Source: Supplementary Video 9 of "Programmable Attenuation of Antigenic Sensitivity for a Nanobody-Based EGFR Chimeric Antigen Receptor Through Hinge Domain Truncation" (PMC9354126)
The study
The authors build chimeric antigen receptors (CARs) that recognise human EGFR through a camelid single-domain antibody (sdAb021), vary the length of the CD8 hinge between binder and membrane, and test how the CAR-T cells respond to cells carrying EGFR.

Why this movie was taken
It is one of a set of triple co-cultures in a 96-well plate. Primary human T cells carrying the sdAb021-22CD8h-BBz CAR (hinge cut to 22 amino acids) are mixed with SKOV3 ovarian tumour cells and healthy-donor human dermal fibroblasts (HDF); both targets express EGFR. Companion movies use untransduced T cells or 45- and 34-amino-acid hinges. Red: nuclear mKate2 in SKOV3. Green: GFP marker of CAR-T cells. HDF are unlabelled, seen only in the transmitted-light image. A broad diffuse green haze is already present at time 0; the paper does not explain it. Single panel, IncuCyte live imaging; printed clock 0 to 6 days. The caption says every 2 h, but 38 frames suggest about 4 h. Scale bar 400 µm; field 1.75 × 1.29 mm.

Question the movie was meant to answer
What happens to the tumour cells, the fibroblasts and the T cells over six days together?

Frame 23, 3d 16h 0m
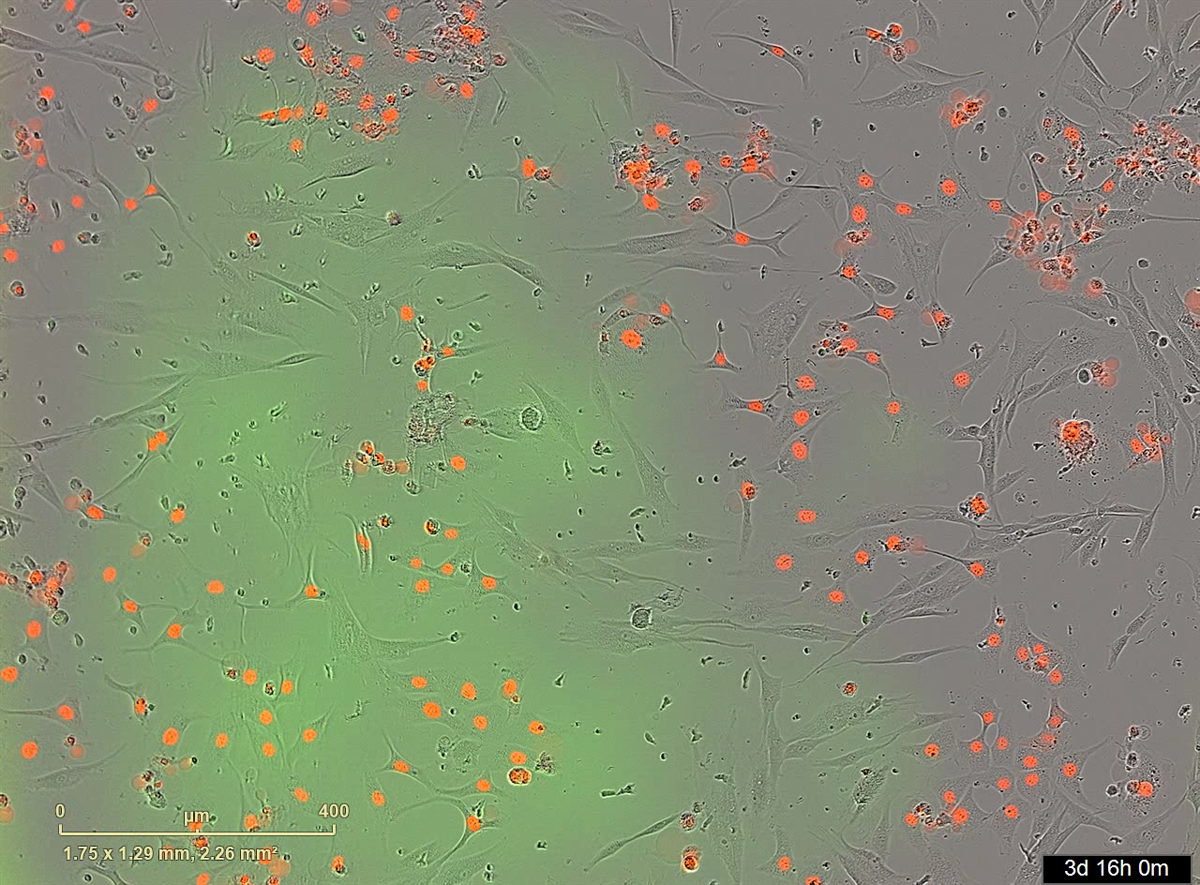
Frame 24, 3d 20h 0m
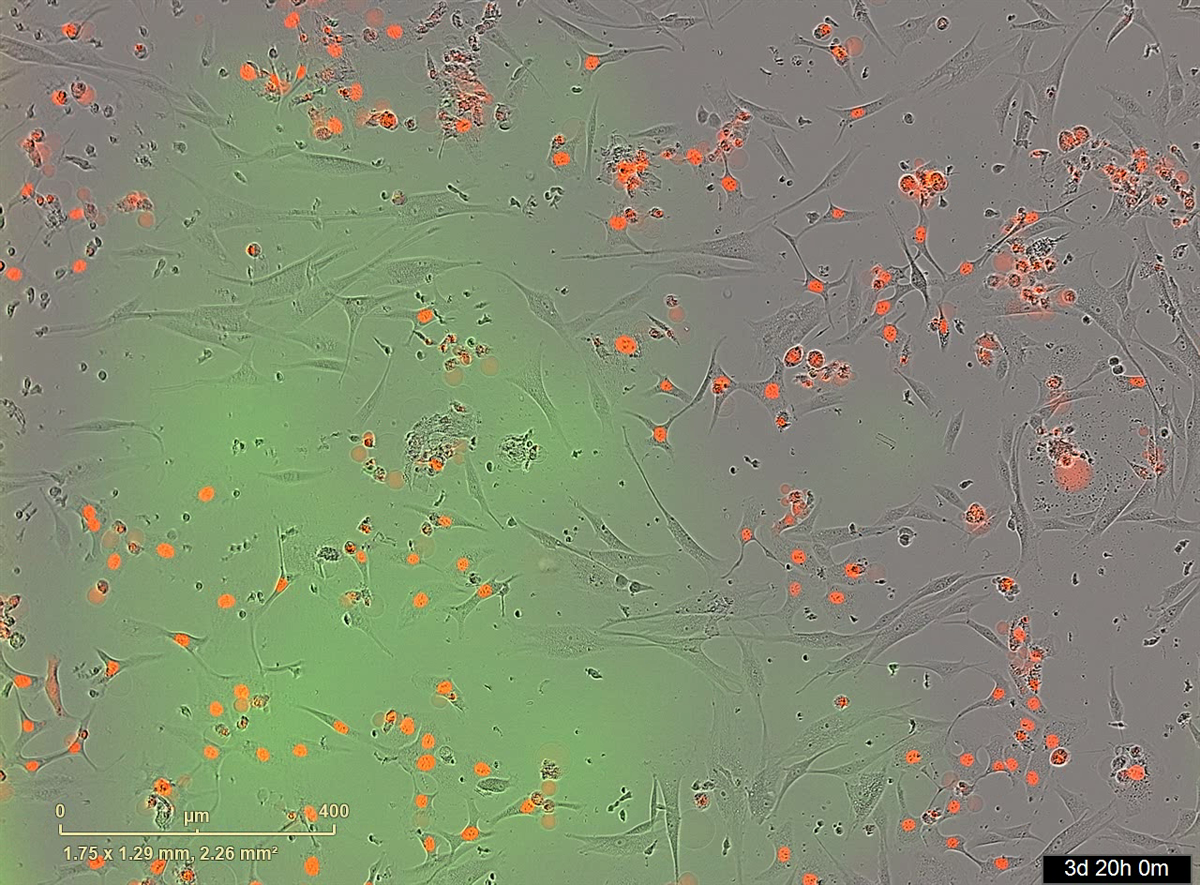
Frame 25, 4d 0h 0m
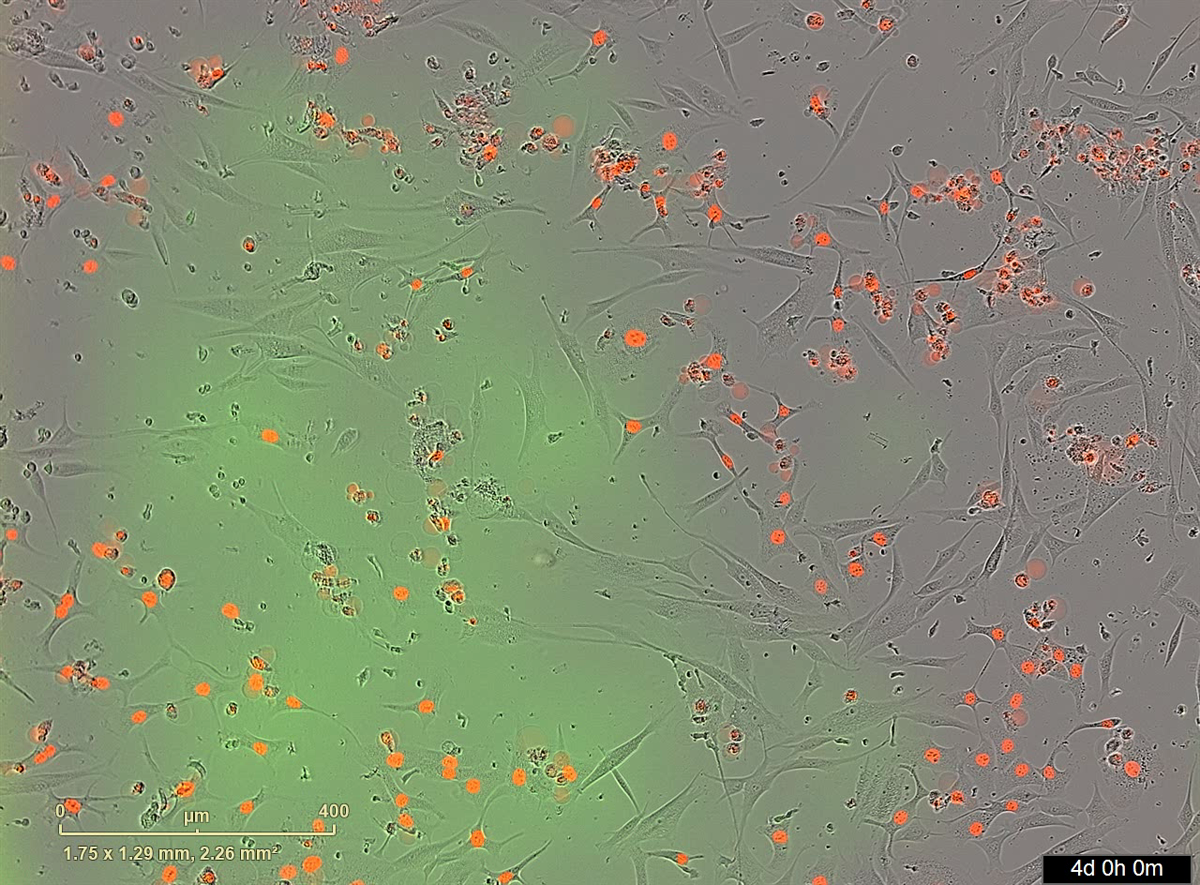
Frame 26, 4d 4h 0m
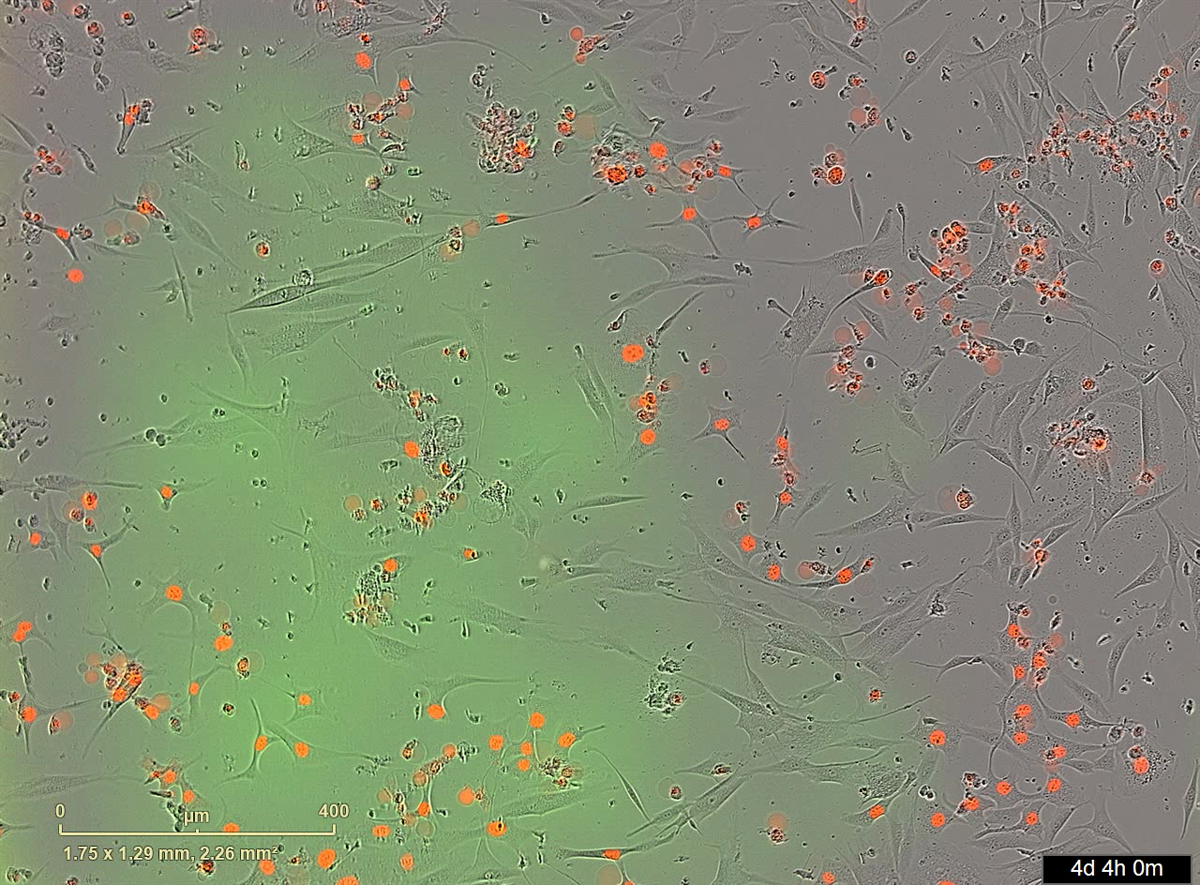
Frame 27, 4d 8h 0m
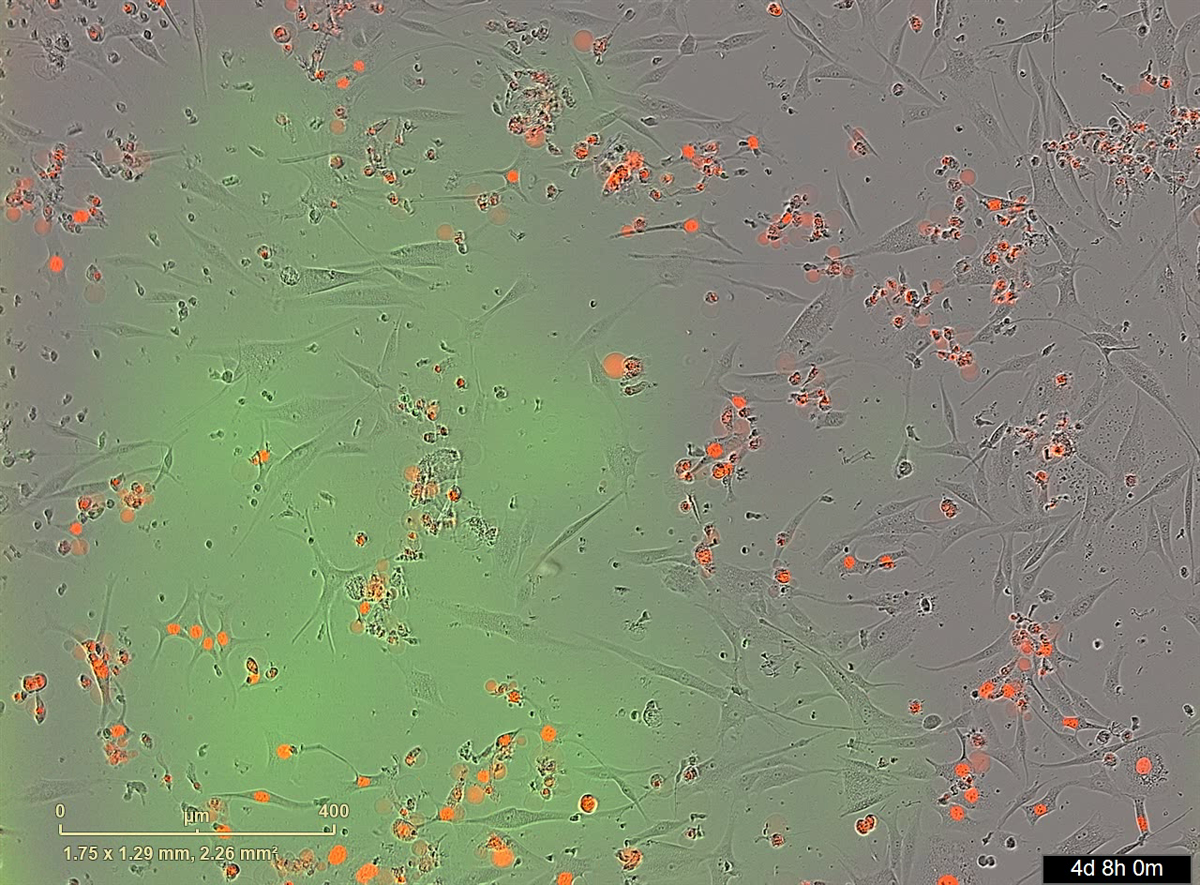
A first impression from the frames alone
Nuclear mKate2 moves into large smooth balloons and stays there, so the nuclear envelope may fail hours before the cell surface becomes leaky to protein. Condensed tumour bodies sit beside pale, round balloons filled evenly with mKate2. Such balloons remain visible in successive 4-hour frames, although the same balloon cannot always be followed. A nuclear-targeted fluorescent protein is small enough to pass through open gasdermin-type pores or a torn membrane, so a balloon that holds it should be sealed or only slightly leaky. The inferred order is nuclear envelope rupture, filling of a surface bleb, then late bursting; the giant cell's balloon fades to a diffuse patch by frame 25. This is finer than simple 'membrane failure' and would count against immediate perforin or gasdermin lysis as the last step. Defocused nuclei of floating cells could mimic some balloons.

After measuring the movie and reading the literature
Nuclear dye fills, then fades from, death balloons
Dying ovarian cancer cells blow out smooth surface balloons that fill with a red protein normally kept in the nucleus; in the three coloured-to-pale balloons that could be followed the red faded while the balloon outline was still there, which does not show whether the nuclear envelope had broken.

The deciding tests cannot be run on these movies: no nuclear-envelope marker, membrane dye, DNA dye or z-stack exists. What follows separates what is seen from what is inferred.

As SKOV3 cells die they push out smooth round balloons beside a shrunken nuclear remnant. The balloons contain the red protein that living cells keep in the nucleus. They are real: the detector finds 0-3 per frame up to frame 20 and up to 16 in frames 21-30, while bright nuclei fall from 126 to 2, and 12 of 12 randomly drawn detections look like balloons. The giant cell goes from intact nucleus (frame 22) through collapse (23) to a 55 um balloon (24) and a pale patch (25); whether it burst or leaked cannot be told.

The statement that balloons stay for successive frames is weak. Linking joined 4 of 103, and at most 4 of 12 sampled had a plausible partner 4 h later. I could follow four balloons in three movies, chosen because they were followable. In the main movie, red excess fell 95, 40, 10, 8, 7 over 16 h without shrinkage, while living nuclei did not dim. In Video 2, balloon A held 135 and 129, then fell to 80 and 55 over 4 h. A Video 7 balloon faded weakly. Against this, Video 2 balloon C kept a pale colour for 20 h. The rims of the main, A and C balloons beat at least 97% of random positions, but only with a second test chosen after a first one failed in frames 29-31.

So one part of the first reading survives: nuclear protein leaves the nucleus before it leaves the cell, and some balloons hold it for hours. Two parts do not. A ruptured envelope is not needed: mKate2 is small enough for nuclear pores once import stops (established knowledge), and apoptotic pores leak (review). And a sealed balloon that bursts is not what 2 of 4 followed balloons show; their red faded while a rim remained. Leakage is inferred, with defocus a possible contributor. Neither gasdermin pores nor perforin is excluded.

Balloons also occur with 45- and 34-residue hinges and with mock T cells, so they are not a hinge effect and need not be CAR killing.

Figure 6 and Supplementary Figure 8 show counts, images, viability and activation, not this. Ballooning in secondary necrosis, leaky blebs in NK-killed tumour cells and nuclear leakage in apoptosis are published. This is a new case of a known kind, resting on few followed balloons.

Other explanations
1. Envelope rupture, then a sealed balloon, then late bursting. For: bright balloons hold red for some hours; Video 2 C keeps some for 20 h. Against: rim outlasts most of the red in 2 of 4 followed balloons; bursting was not resolved in any. About 15% for sealed-then-burst as the usual course. Envelope rupture versus pore leakage: cannot tell.
2. Out-of-focus nuclei. Against: 12 of 12 sampled main-movie detections look like discs beside dead bodies, rims in the followed ones, no nucleolar holes, up to 55 um. About 3% for typical main-movie balloons; but in Video 6 about 16 of 24 detections were dim flat nuclei, so this error is real there.
3. Mitotic or rounded cells with dispersed reporter. Against: disc is beside a condensed, fragmented remnant. About 2%.
4. Display or compression halo. Against: detector gives 0-3 per frame among up to 126 bright nuclei in frames 1-20. About 1%.
5. Mixtures, including sealed and leaky balloons side by side: about 4%, probably underrated given Video 2 C. Gasdermin E, perforin and NINJ1 are compatible and untested.

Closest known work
Nearest: PMC5216131 (opened, passages): caspase-3-cut DFNA5/gasdermin E drives secondary necrosis with membrane ballooning. Same balloons; different stimulus and cells, and no nuclear reporter in the passages read.
PMC8323222 (opened, passages): NK-killed MCF7 form large blebs, with abrupt loss of a cytosolic FRET reporter and PI entry. Same lymphocyte-killed epithelial tumour blebs and leakage; different killer, reporter and speed.
PMC7184752 (opened, passages; review): apoptosis makes the nuclear envelope permeable by pore cleavage, breakdown or Bax-dependent bubbles. Same nuclear exit; no surface balloons.
PMC6294780 (opened, passages): pyroptotic macrophages form balloon-like protrusions as membrane integrity is lost. Same morphology; different cells, no nuclear protein followed.
PMC12401683 (opened, one passage; abstract): NINJ1 on apoptotic vesicles regulates stability and content release. Related leakage only.
Left as new: only the time course of a nuclear reporter fading in a few CAR-T-associated balloons.

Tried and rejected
Automatic linking: 4 of 103. First rim test: failed in frames 29-31; second statistic passed but was chosen after the failure, on hand-placed centres. Detector counts in Video 6: about 16 of 24 sampled are not balloons, so rejected. Mass conservation in the giant cell: nuclei clipped and neighbours included, not claimed. Population redness: flat 27-39 in frames 20-30, but the detector excludes colourless shells, so uninformative and not evidence of leakage. Search for nuclear reporter dispersal in killed targets: nothing relevant. First script failed on a missing module.

